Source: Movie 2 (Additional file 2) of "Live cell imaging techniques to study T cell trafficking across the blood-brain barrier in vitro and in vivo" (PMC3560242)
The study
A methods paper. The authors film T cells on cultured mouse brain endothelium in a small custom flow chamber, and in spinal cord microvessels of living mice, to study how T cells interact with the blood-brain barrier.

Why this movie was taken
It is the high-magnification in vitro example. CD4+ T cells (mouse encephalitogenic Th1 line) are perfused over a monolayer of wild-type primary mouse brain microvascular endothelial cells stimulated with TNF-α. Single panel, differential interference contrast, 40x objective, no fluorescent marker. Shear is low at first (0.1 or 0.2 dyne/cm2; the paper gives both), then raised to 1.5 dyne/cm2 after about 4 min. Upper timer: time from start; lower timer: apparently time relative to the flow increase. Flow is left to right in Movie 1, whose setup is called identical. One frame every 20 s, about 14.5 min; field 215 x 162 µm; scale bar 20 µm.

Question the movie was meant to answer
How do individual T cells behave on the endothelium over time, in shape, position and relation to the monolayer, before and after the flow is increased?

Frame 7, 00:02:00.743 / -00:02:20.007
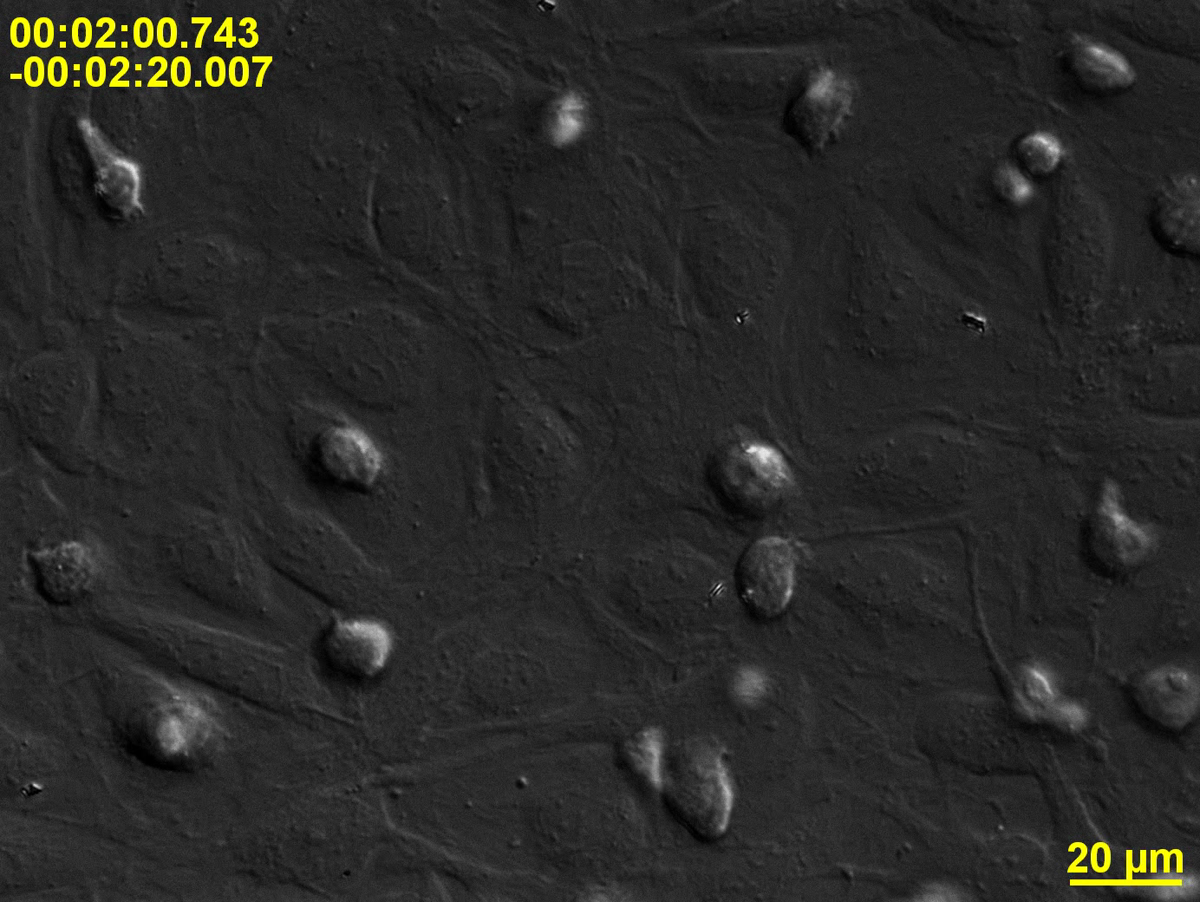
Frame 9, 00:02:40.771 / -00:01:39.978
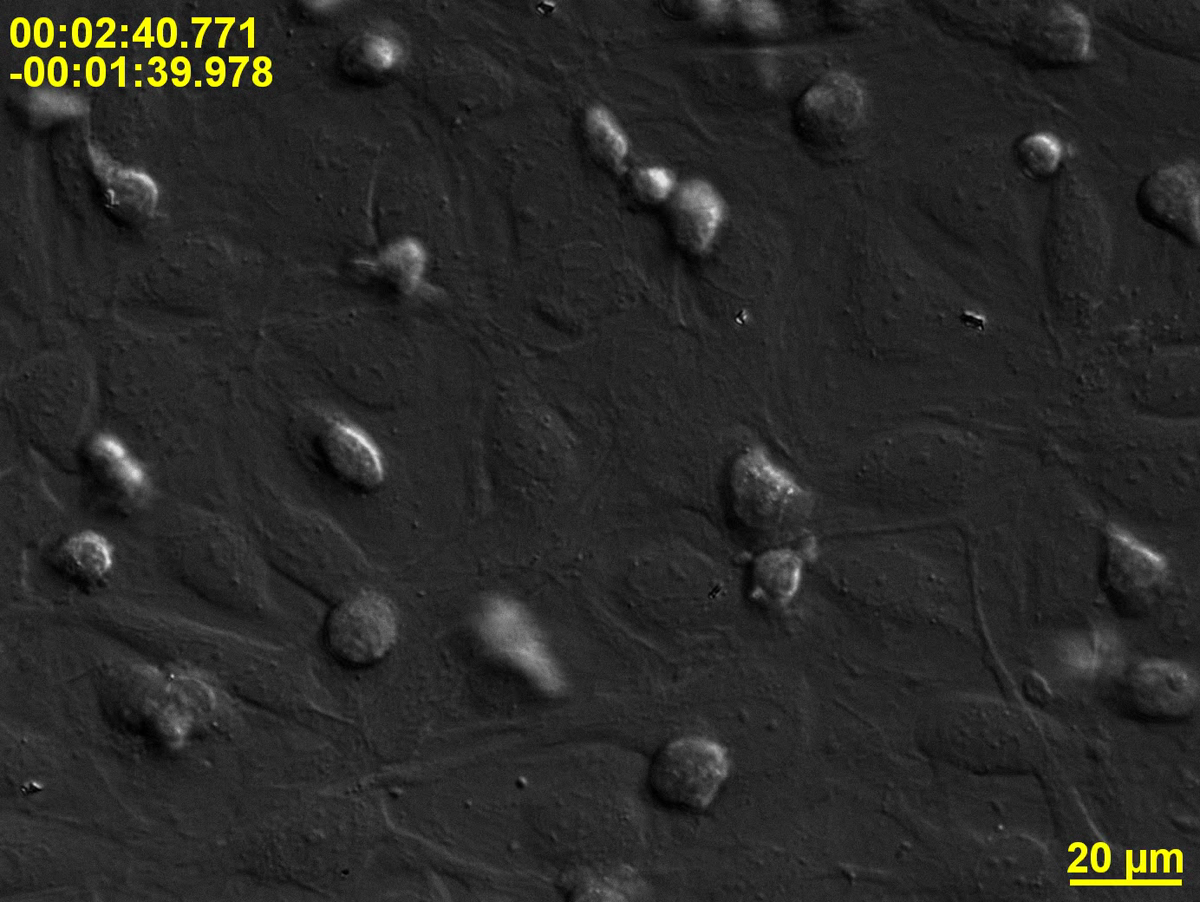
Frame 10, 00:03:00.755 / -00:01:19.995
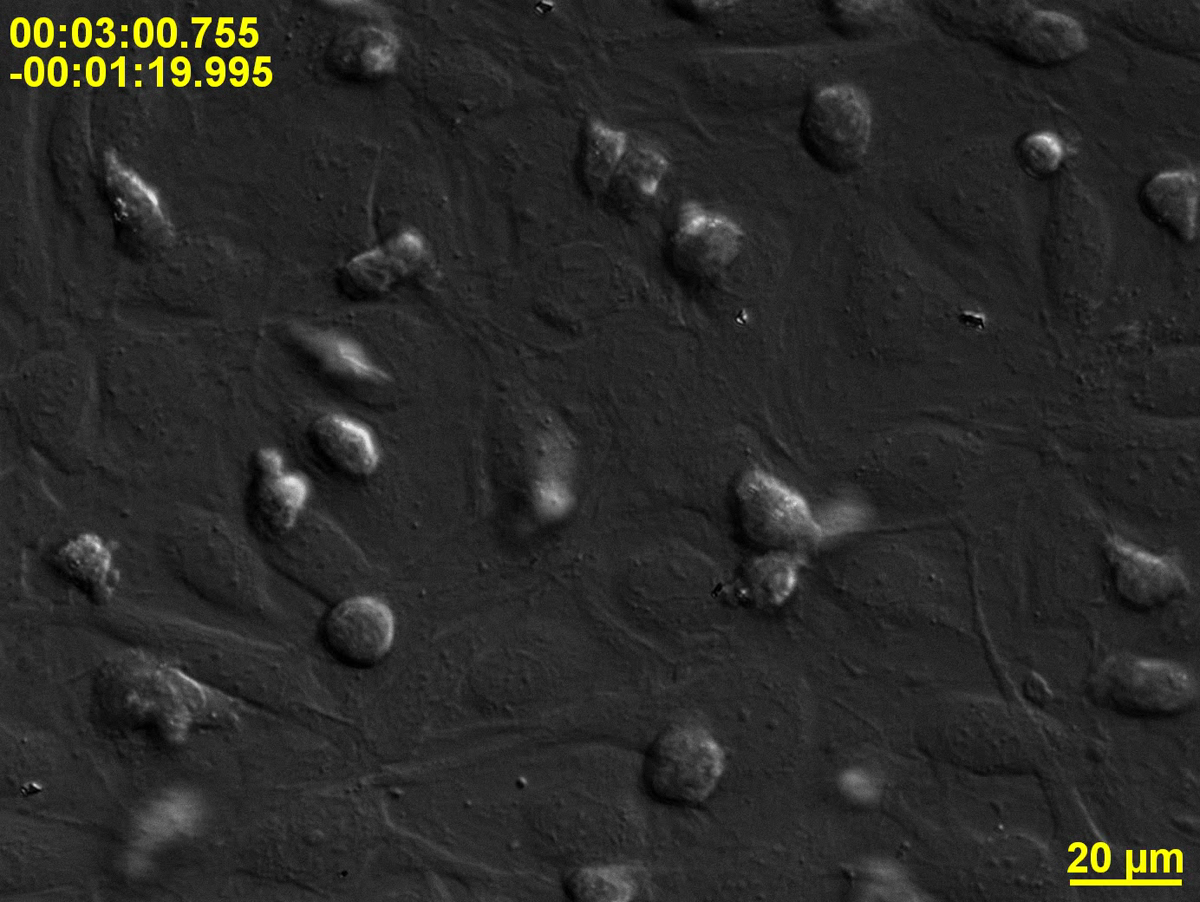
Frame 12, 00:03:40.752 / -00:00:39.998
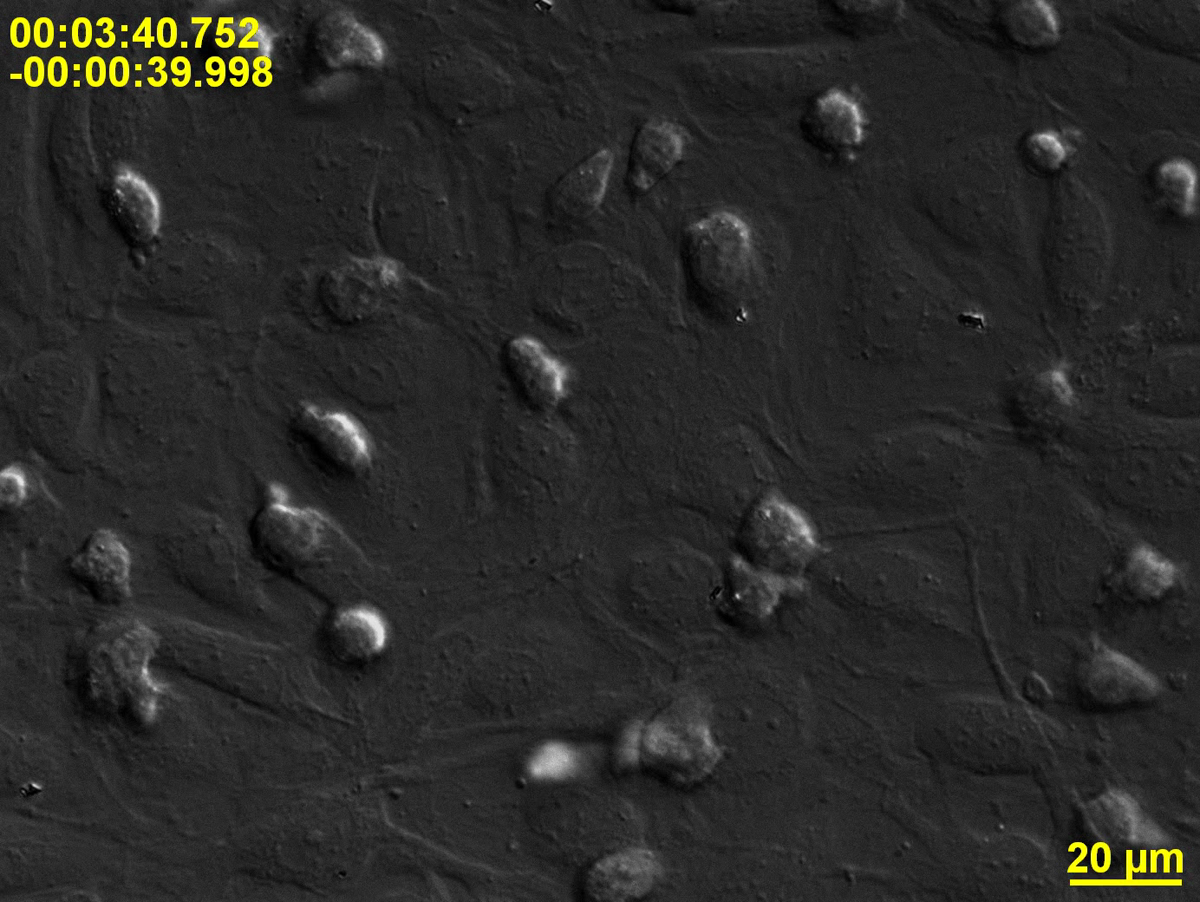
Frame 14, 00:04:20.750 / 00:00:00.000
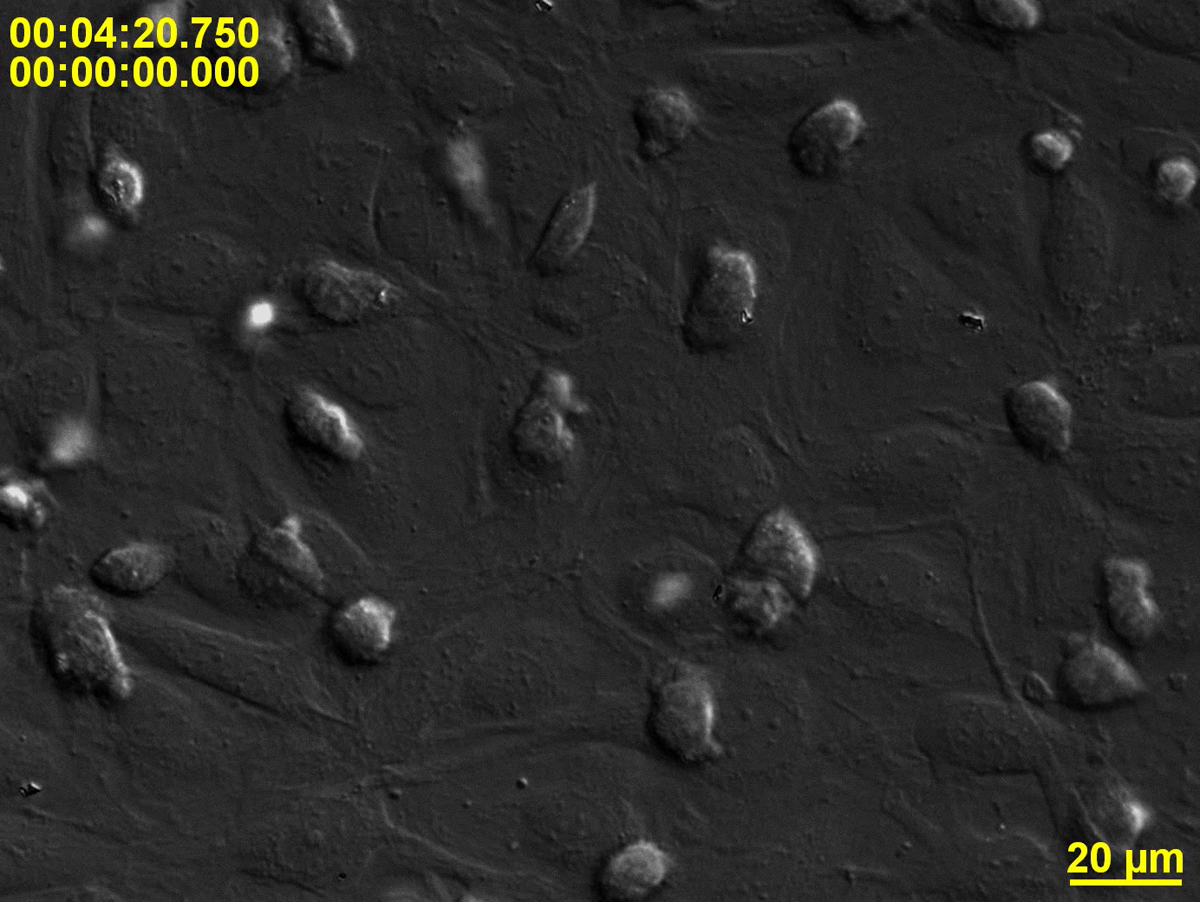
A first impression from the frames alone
A T cell that hardly crawled appears to cross almost where it arrested. Followed through the sheets, the disc present at 2:00 seems to be the same cell that flattens at about 12:30. Its net displacement over roughly 10 min is only about 7 µm, by rough reading. It rounds, pulses and briefly elongates, but never makes a sustained crawl, then loses its raised body beside a flat outlined sheet. In other work, T cells on brain endothelium often crawl far, often upstream, before crossing. If the track is right, search crawling is not obligatory: the cell may have arrested on a permissive site, or waited until the endothelium beneath it became permissive. Position below the endothelium is inferred.

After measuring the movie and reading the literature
A T cell crosses near where it stopped
One T cell stayed within about one cell width of where it settled on brain-vessel lining cells for roughly nine minutes, then seemed to slip under the layer close to that spot, a behaviour that a later study of the same cell system already counts as 'stationary before crossing'.

First, what could not be tested: depth. These are transmitted-light images without junction labels, so 'below the endothelium' is inferred throughout, and nothing here tests why the cell crossed where it did.

T cells on inflamed brain endothelium are usually described as crawling far before they find a place to pass. The first reader noticed a cell that seemed to skip this. It lands at 2:00 near the end of a long spindle-shaped endothelial cell and can be followed in every frame to 12:28. A granular neighbour touches it at about 7:20-9:00 and leaves to the lower right; the two do not exchange identity.

Its body moves out at most 12.1 µm, just over one cell diameter, and returns; when a flat sheet starts to grow at about 10:50 it is 7-8 µm from its first position. By 12:48 the bright body has shrunk from 64 to 6 µm2, while flat texture beside it rose from 57 to 131 µm2; a cell-free control box stayed at 42. A last bright dot sits on the sheet's tip.

'Hardly crawled' needs softening. Its path is about 32 µm, and its speed and excursion are within the range of 32 tracks in the movie. A short out-and-back search remains possible. The first sheet patch also appears 11-13 µm left of the body, which leaves about 10% for another owner.

The cell is not an outlier. Of five crossings that I could follow cleanly, two travelled up to about 1.3 diameters before crossing began: this cell (12.1 µm) and one at the right edge (6-7 µm by f16-f17). The other three had maximum excursions of about 15, 17 and 21 µm, about 1.5-2 diameters. Two more crossings were left out because tracks mixed. In Movie 3 about three of 37 numbered cells look similar by eye; Movie 1 was not testable.

The source paper does not describe this cell; its completed-crossing category is 'crawling/diapedesis'. But the nearest paper, on encephalitogenic CD4 T cells and the same endothelium, already defines diapedesis 'with or without prior crawling' and classes crossing cells as crawling or stationary beforehand. A CD8 study has 'probing + diapedesis'.

So the observation holds for one cell, the general inference is already known, and the suggestion of a permissive site, ready or becoming ready, is untested. Interest is low.

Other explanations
1) Identity swap with the granular neighbour: argued against by continuous position and texture at 20 s; about 3%. Faster sampling cannot be run. 2) The flat sheet belongs to another cell: the first patch lies 11-13 µm left of the body, near where the granular cell had been until about f31 (for); but the granular cell stays whole and moves to (280,770), the sheet grows as the body shrinks, and the last bright dot sits on the sheet's tip at f40-f43 (against); about 10%. 3) Spreading on top rather than crossing: not testable in depth; the sheet takes up the endothelial outlines and slides along them; about 7%. 4) Detachment: the body shrinks in place over five frames rather than vanishing; under 3%. 5) An ordinary short search crawl, 12 µm out and back over about 32 µm of path: compatible with all the data, and it weakens the 'no search' reading. The paper's crawling threshold of two diameters only makes this a matter of naming.

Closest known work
Nearest: PMC6460670 (opened). Encephalitogenic CD4 T cells on pMBMECs under flow; diapedesis defined 'with or without prior crawling'; Figure 5I (read in the legend and text, not viewed) classes transmigrating cells by prior behaviour, crawling or stationary. Same: phenomenon, T cell type, endothelium, flow. Differs: IL-1β instead of TNF-α, 5 s frames, PECAM-1 comparison, crawling threshold of one diameter. By that one-diameter rule this cell's 12 µm excursion might be scored as moving, so the match is to the behaviour class, not exact. What is left as new: only this one cell's out-and-back path. PMC10229608 (opened): CD8 OT-I cells, explicit 'probing + diapedesis' category. PMC8121105 (opened): cites Abadier 2015 that high ICAM-1 prohibits crawling and favours transcellular crossing; lists Rudolph 2016 (PMC5113696, postarrest stalling, CD8; not openable). PMC6527389 (opened): upstream CD4 crawling before crossing HUVEC; not in-place crossing.

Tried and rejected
Automatic search for in-place crossings in Movie 1 (10x phase): tracks broke or followed endothelial halos; no usable case, and since it recovered no known crossing it is not counted as a negative; its first run gave no output. Whole-footprint centroid in Movie 2 merges with neighbours at f7, f21, f22, f24 and f32, used only for cell diameter. Small-patch drift estimate fails after about f18. Crossings at (80,560) and (1130,680) left out of the count because tracks merge or exchange with neighbours.

